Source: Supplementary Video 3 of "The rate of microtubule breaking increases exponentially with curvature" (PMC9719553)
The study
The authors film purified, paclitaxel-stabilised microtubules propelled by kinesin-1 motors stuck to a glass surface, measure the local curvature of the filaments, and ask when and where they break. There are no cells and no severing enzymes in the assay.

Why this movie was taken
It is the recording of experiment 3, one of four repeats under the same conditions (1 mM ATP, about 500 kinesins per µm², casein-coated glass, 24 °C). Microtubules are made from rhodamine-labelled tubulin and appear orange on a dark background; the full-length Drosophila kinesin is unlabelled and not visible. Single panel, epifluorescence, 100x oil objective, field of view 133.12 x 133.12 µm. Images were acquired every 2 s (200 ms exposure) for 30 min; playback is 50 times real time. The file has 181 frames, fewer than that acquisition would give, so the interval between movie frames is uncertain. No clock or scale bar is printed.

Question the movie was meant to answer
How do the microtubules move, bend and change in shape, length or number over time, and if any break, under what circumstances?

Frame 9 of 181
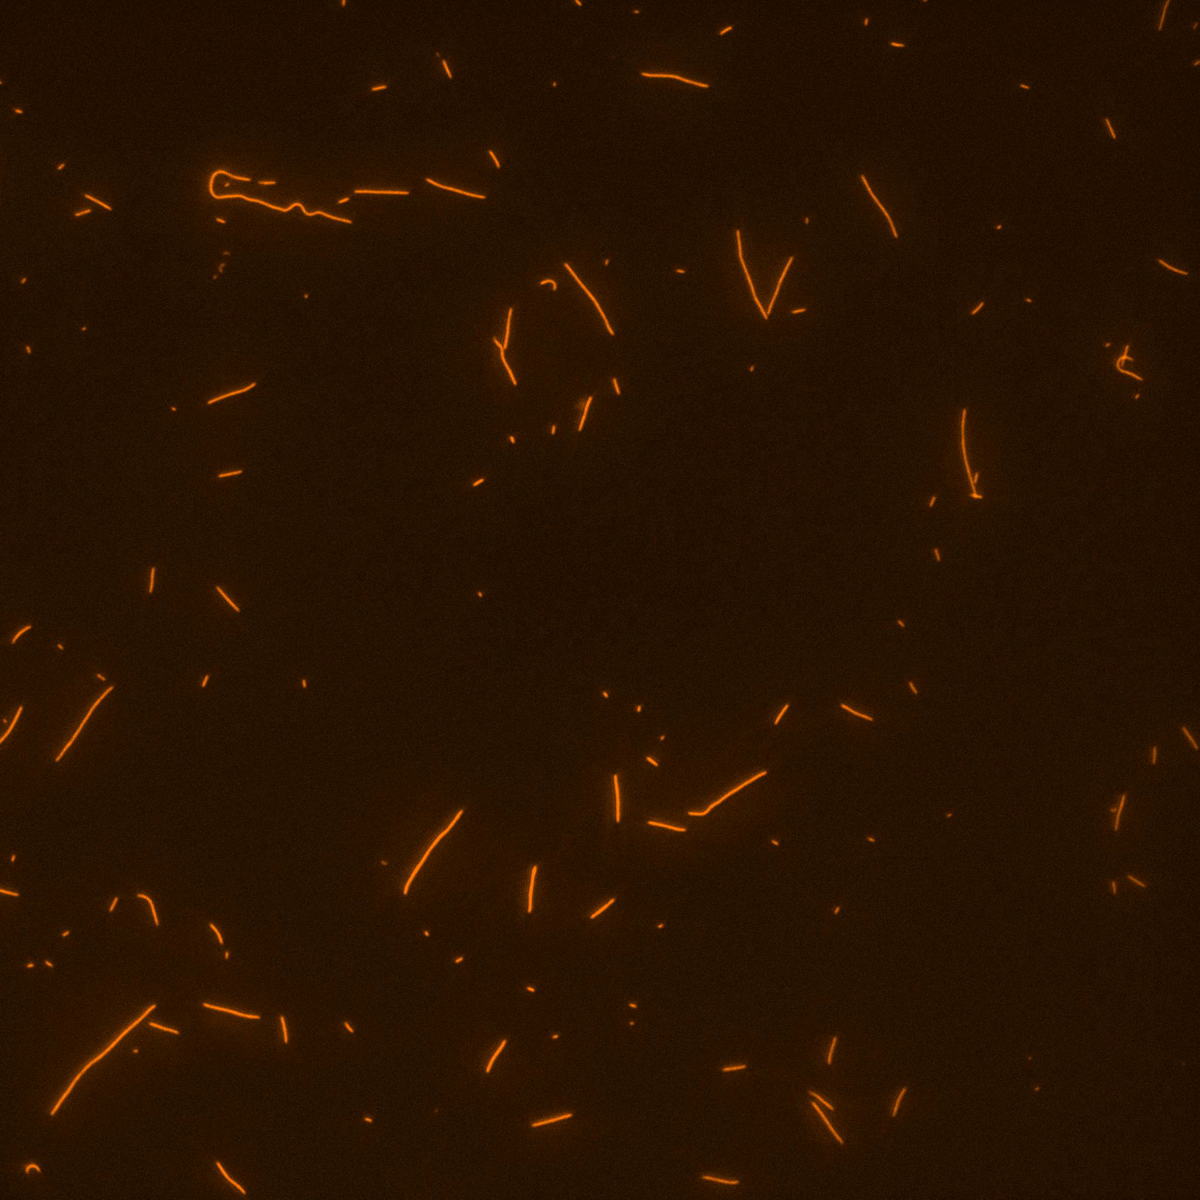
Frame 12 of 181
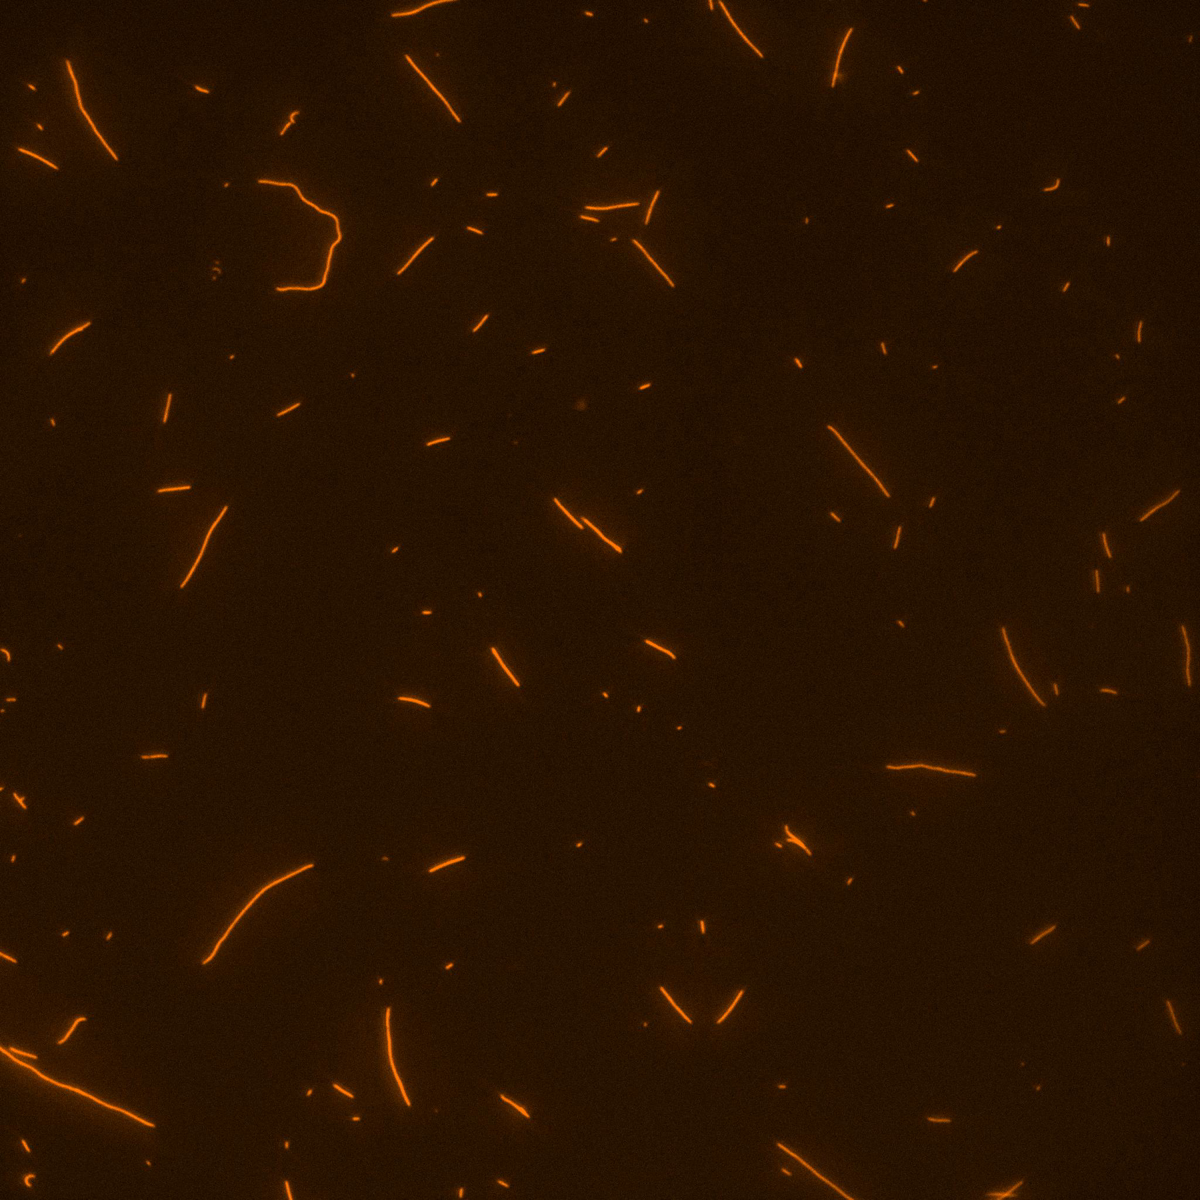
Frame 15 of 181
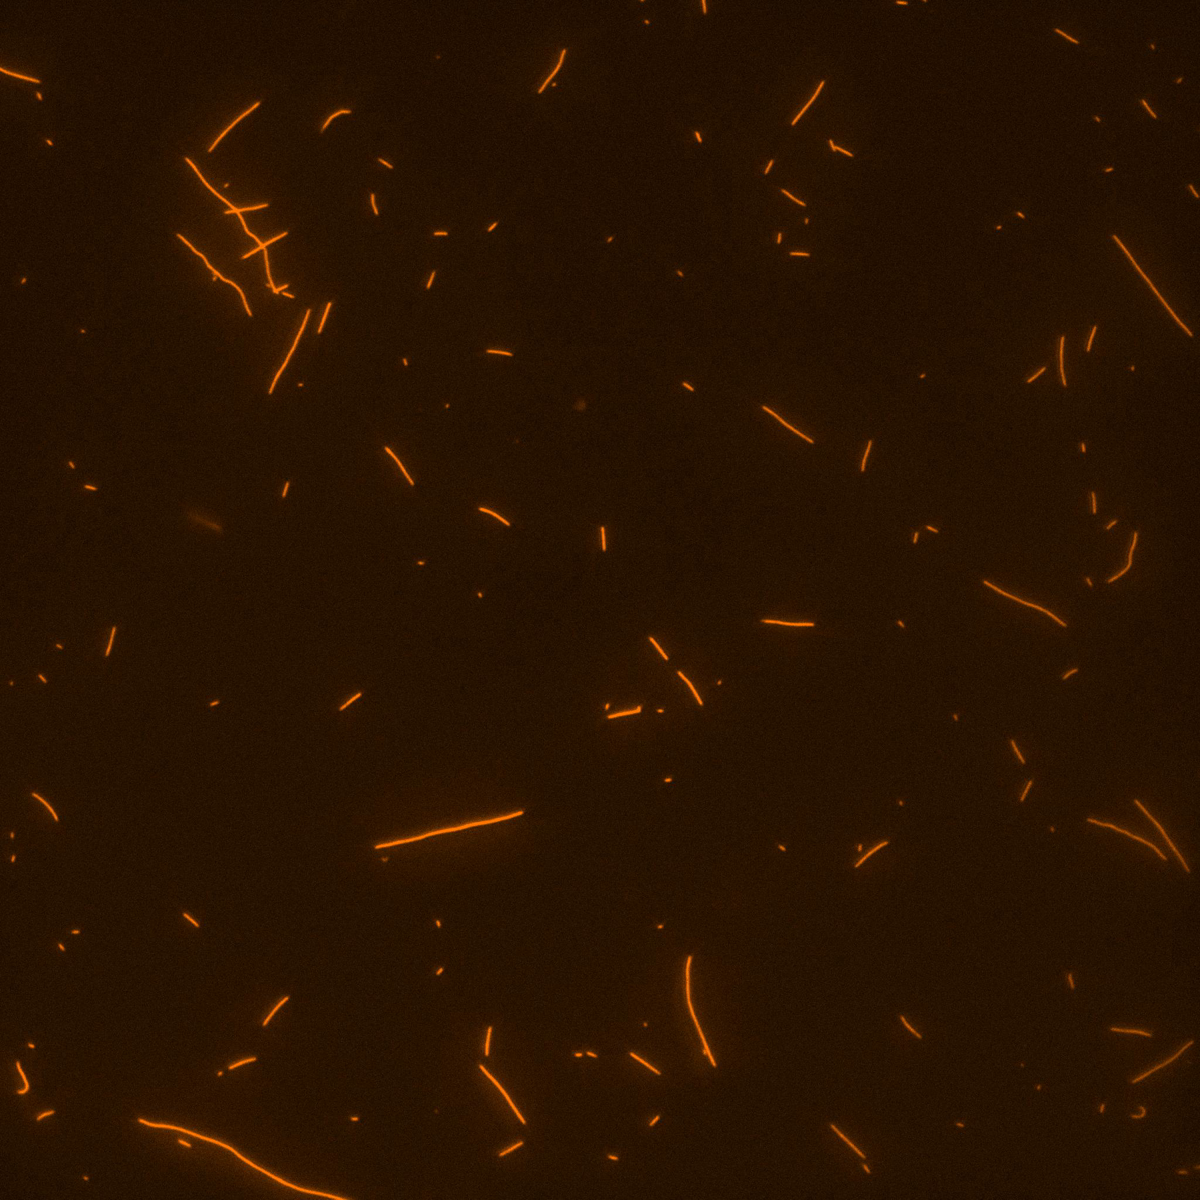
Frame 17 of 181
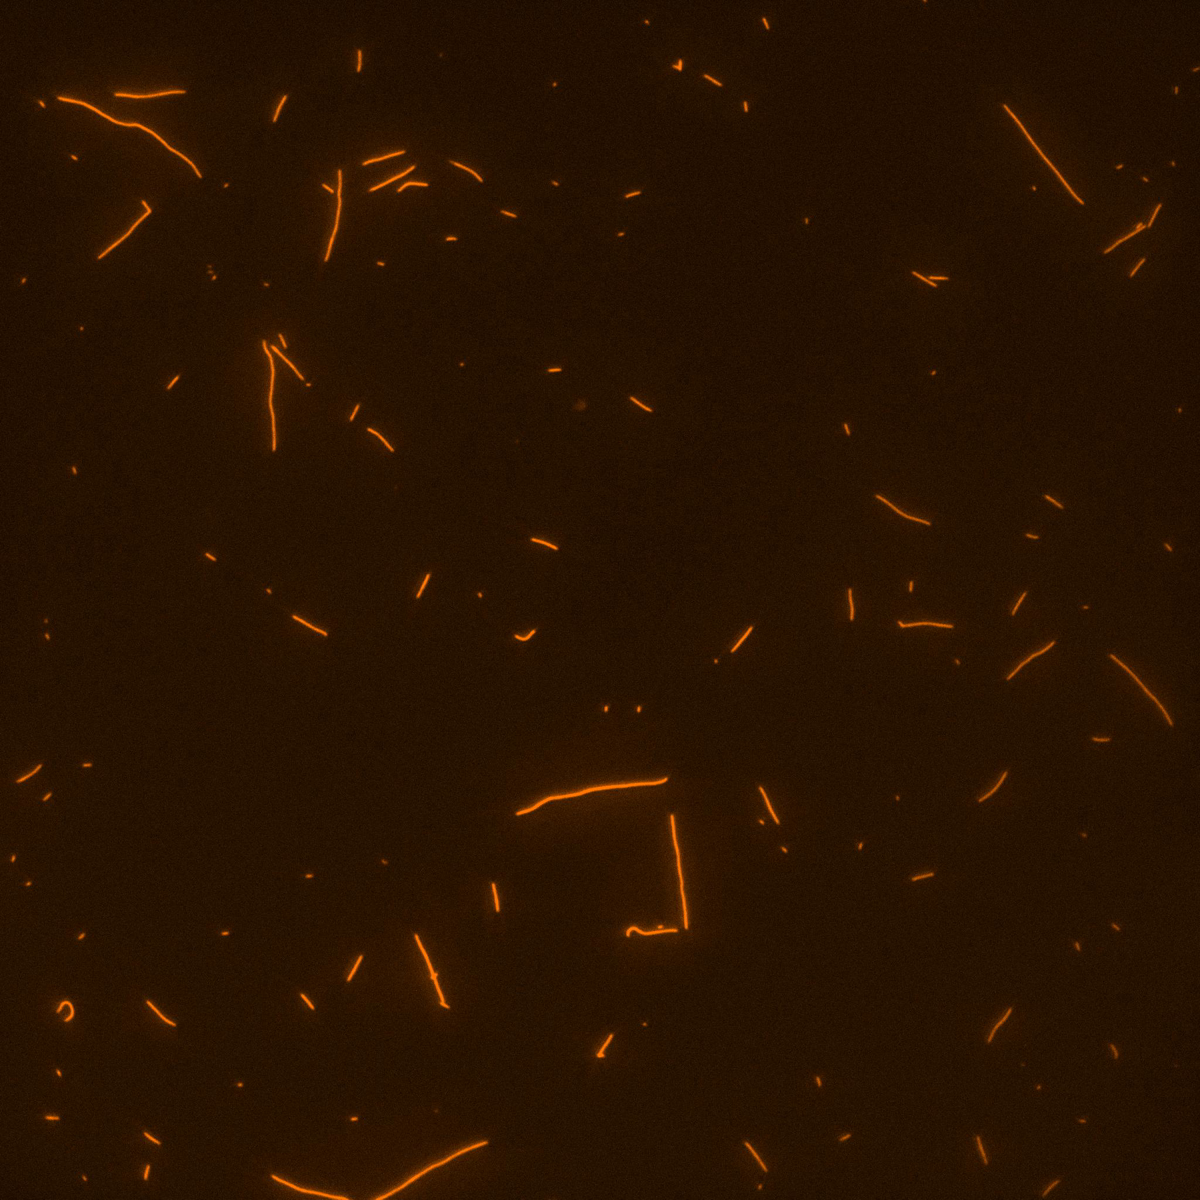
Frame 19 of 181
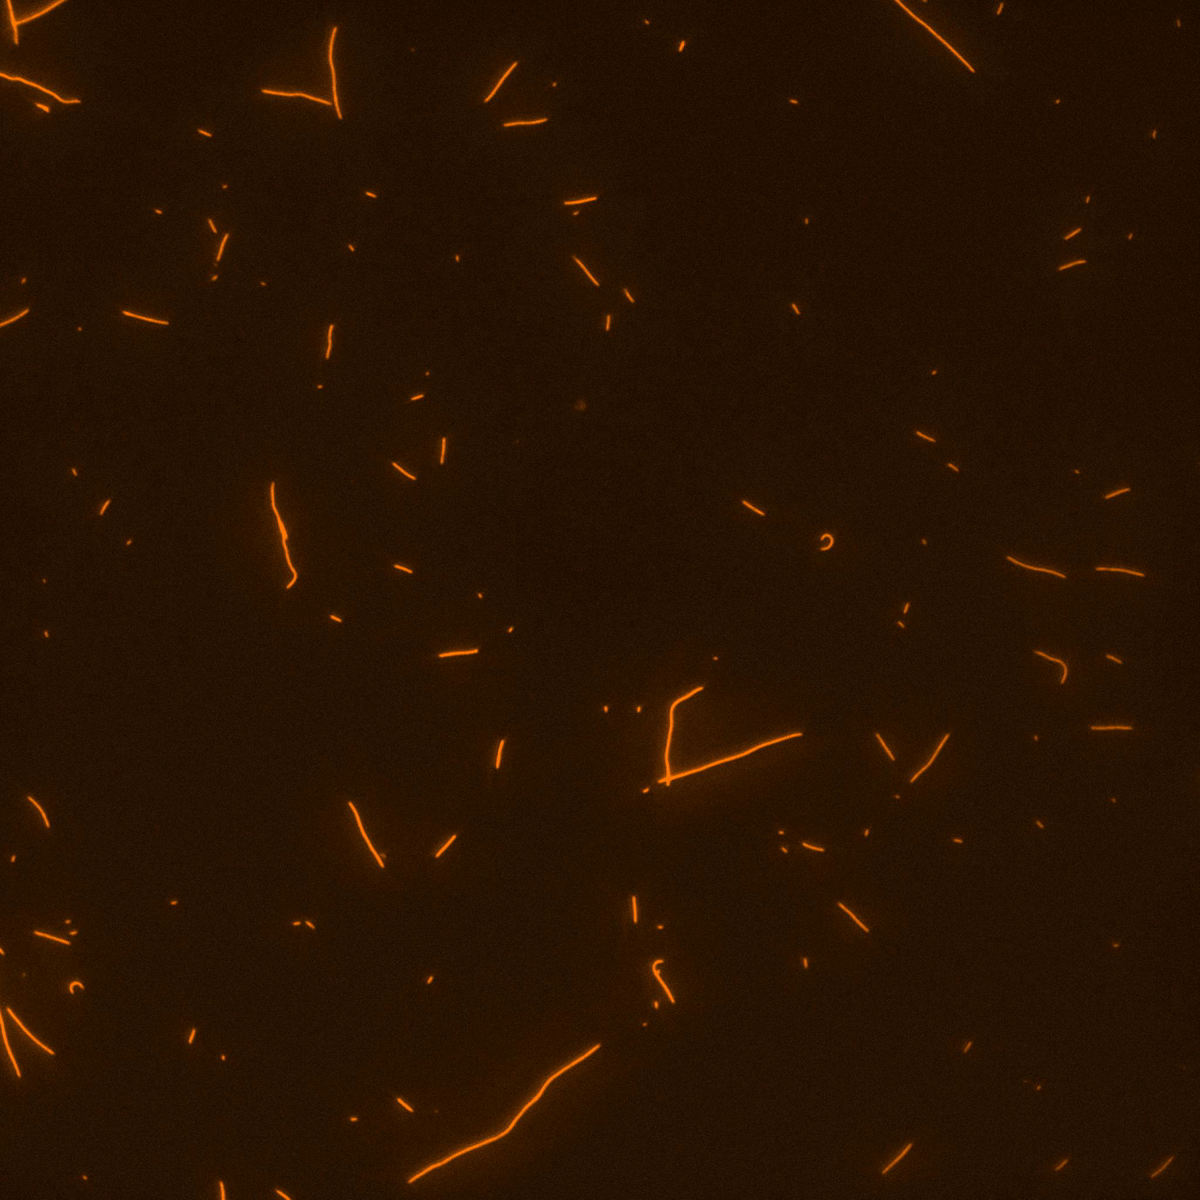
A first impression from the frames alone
Kinesin-driven filaments break when the leading tip is held and the lattice behind it is buckled or wound, not simply when they bend tightly. Seen in frames: in the traced losses the leading tip hooks, the lattice behind ripples, folds or coils, and the filament leaves shorter. Usually a new piece stays fixed at the turn, and the lengths roughly add up. Equally tight bends that travel through the lattice as a filament rounds a corner mostly recover at constant contour; examples are frames 5-7, 12, 46 and 83-85, and the 17 µm filament over about 150 µm of path. Inference: a held tip adds sustained compression and lets curvature concentrate beside the pin. Curvature would then be necessary but not sufficient. The pin itself is not visible and each break falls between frames.

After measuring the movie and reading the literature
Stuck leading tips and microtubule breaking: already published
In this movie 4 of the 6 microtubule breaks named by the first reader are measurable, but only 3 of them look like a stuck, buckled front end and the authors themselves count the fourth as a break without sticking; the general link between sticking and breaking is the source paper's own main result.

The decisive comparison, breaking of held and free tips at matched curvature, could not be made from this movie. It keeps one image per about 10 s, and my automatic count was spoiled by crossing filaments. My hand-picked cases do not separate the groups: 3 of 9 held-looking bends and 2 of 6 free-looking ones lost length.

When the front of a gliding microtubule catches on the surface, motors behind keep pushing, and the lattice hooks, ripples or coils. The first reader named six losses. Four of six are measurable. The longest filament goes from 24.9 to about 22 µm at frames 8-9, then from 21.9 to 17.3 µm with a 3.7 µm piece at frames 12-13. A folded filament goes from 11.2 to 9.8 µm at frames 57-60, leaving a hooked scrap. Frame 139 loses 0.7-1.4 µm, near measurement scatter. Frames 73 and 117 are unconfirmed. A new piece stays at the turn in two of four, and in none is the tip seen stationary beforehand.

Several results oppose the claim. Six held-looking filaments survived, including the two whose tips were best seen to stay put: main frames 53-54 and Video 4 frames 49-50. One corner with no visible pin lost 2.2 µm. Four travelling bends kept their length, as the reader said. No held-tip break was verified in the three other movies.

The reader's prime event, frames 12-13, appears as the paper's Figure 1b. Its 2 s images show the leading end past the turn and advancing, and the authors count it among five smooth-gliding breaks. For that event the reader's own refutation test is met.

The general rule is the paper's main result: 111 of 116 breaks followed pinning, and high curvature alone rarely breaks filaments. Supplementary Figure 1 shows the same held shapes. My confidence in pinning as the main route comes from that count, not from mine.

The cause is untested here. The authors reject compression and infer joint strain on lateral and longitudinal bonds near the tip. In their Supplementary Figure 3c the smooth simulations stop near curvature 0.9 per µm, below most breaks, so compression is weakened, not excluded (my reading).

The nearest later paper I opened, PMC13159159, also finds kinesin-driven buckling breaking microtubules. What remains open is whether one published 'smooth' break began with a brief unseen pin. The finding is real in outline, already published, and of low residual interest.

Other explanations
1. Curvature alone. For: breaking rate rises exponentially with curvature among pinned segments (Fig. 5); my small tally does not separate held from free. Against: only 556 of 4461 filaments with curvature above 0.5 per µm are pinned, yet pinned ones give 111 of 116 breaks. 0.07. Not tested by me.
2. Sustained compression or bend duration (the reader's). Against: the authors find similar compression at equal curvature and no effect of recent bending history, p = 0.18 and 0.52 (Supplementary Fig. 4). For: in Supplementary Fig. 3c some pinned points near curvature 0.2 reach about 20-45 pN, above the smooth points, and the smooth simulations stop near 0.9 per µm while most breaks are at higher curvature, so the comparison does not cover the breaking range (a check with Fig. 4b; my reading). 0.2. Not tested by me.
3. Joint strain on lateral and longitudinal bonds near the tip (authors' model, Fig. 6). For: pinned breaks cluster within 1-2 µm of the tip. It is a schematic inference, unmeasured. 0.45. Not tested by me.
4. Motor extraction of tubulin, light damage or defects. The authors reject these as main factors. 0.15.
5. Tracking artefact: crossings, touching ends and passing pieces. Explains many automatic drops and perhaps frame 73; unlikely for frames 12-13 (seen continuously in Fig. 1b) and 59; possible for the small frame 139 loss.

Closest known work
Nearest: PMC9719553 (source; opened). Same finding, same recordings, with 2 s images and full counts. It differs from the reader by rejecting compression as the cause and by classing frames 12-13 as smooth gliding. Nothing general is left as new; only the classing of that one event can be questioned.
PMC13159159 (opened at passages): kinesin-driven buckling breaks microtubules, typically at high local curvature, and sooner than plain gliding; uses streptavidin-biotin holding and unstabilised lattice.
PMC5175155 (opened at passages): kinesin splits gliding microtubules lengthwise; mentions pinned filaments and fracture; a different failure.
PMC12056559 (opened at passages): simulated pinned filaments rotate or beat; no breaking in the passages read.
PMC4790857 (search abstract only): transient pinning bends microtubules in cells.

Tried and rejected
Automatic break count by tip retardation and curvature: contaminated by crossings, end contacts and mislinks on inspection; output for Video 4 was cut off, Video 1 not printed.
78 high-curvature outlines in the main movie: many are crossings; used only to find cases.
Apparent breaks without strong bending (Video 2 frames 10, 57, 93; Video 4 frames 10, 58): not separable from mislinks or touching filaments; none claimed.
Hand tally of 9 held-looking and 6 free-looking cases: selected, too small, and it does not separate the groups.
Splices and exposure: frame-to-frame difference is smooth and the background constant.

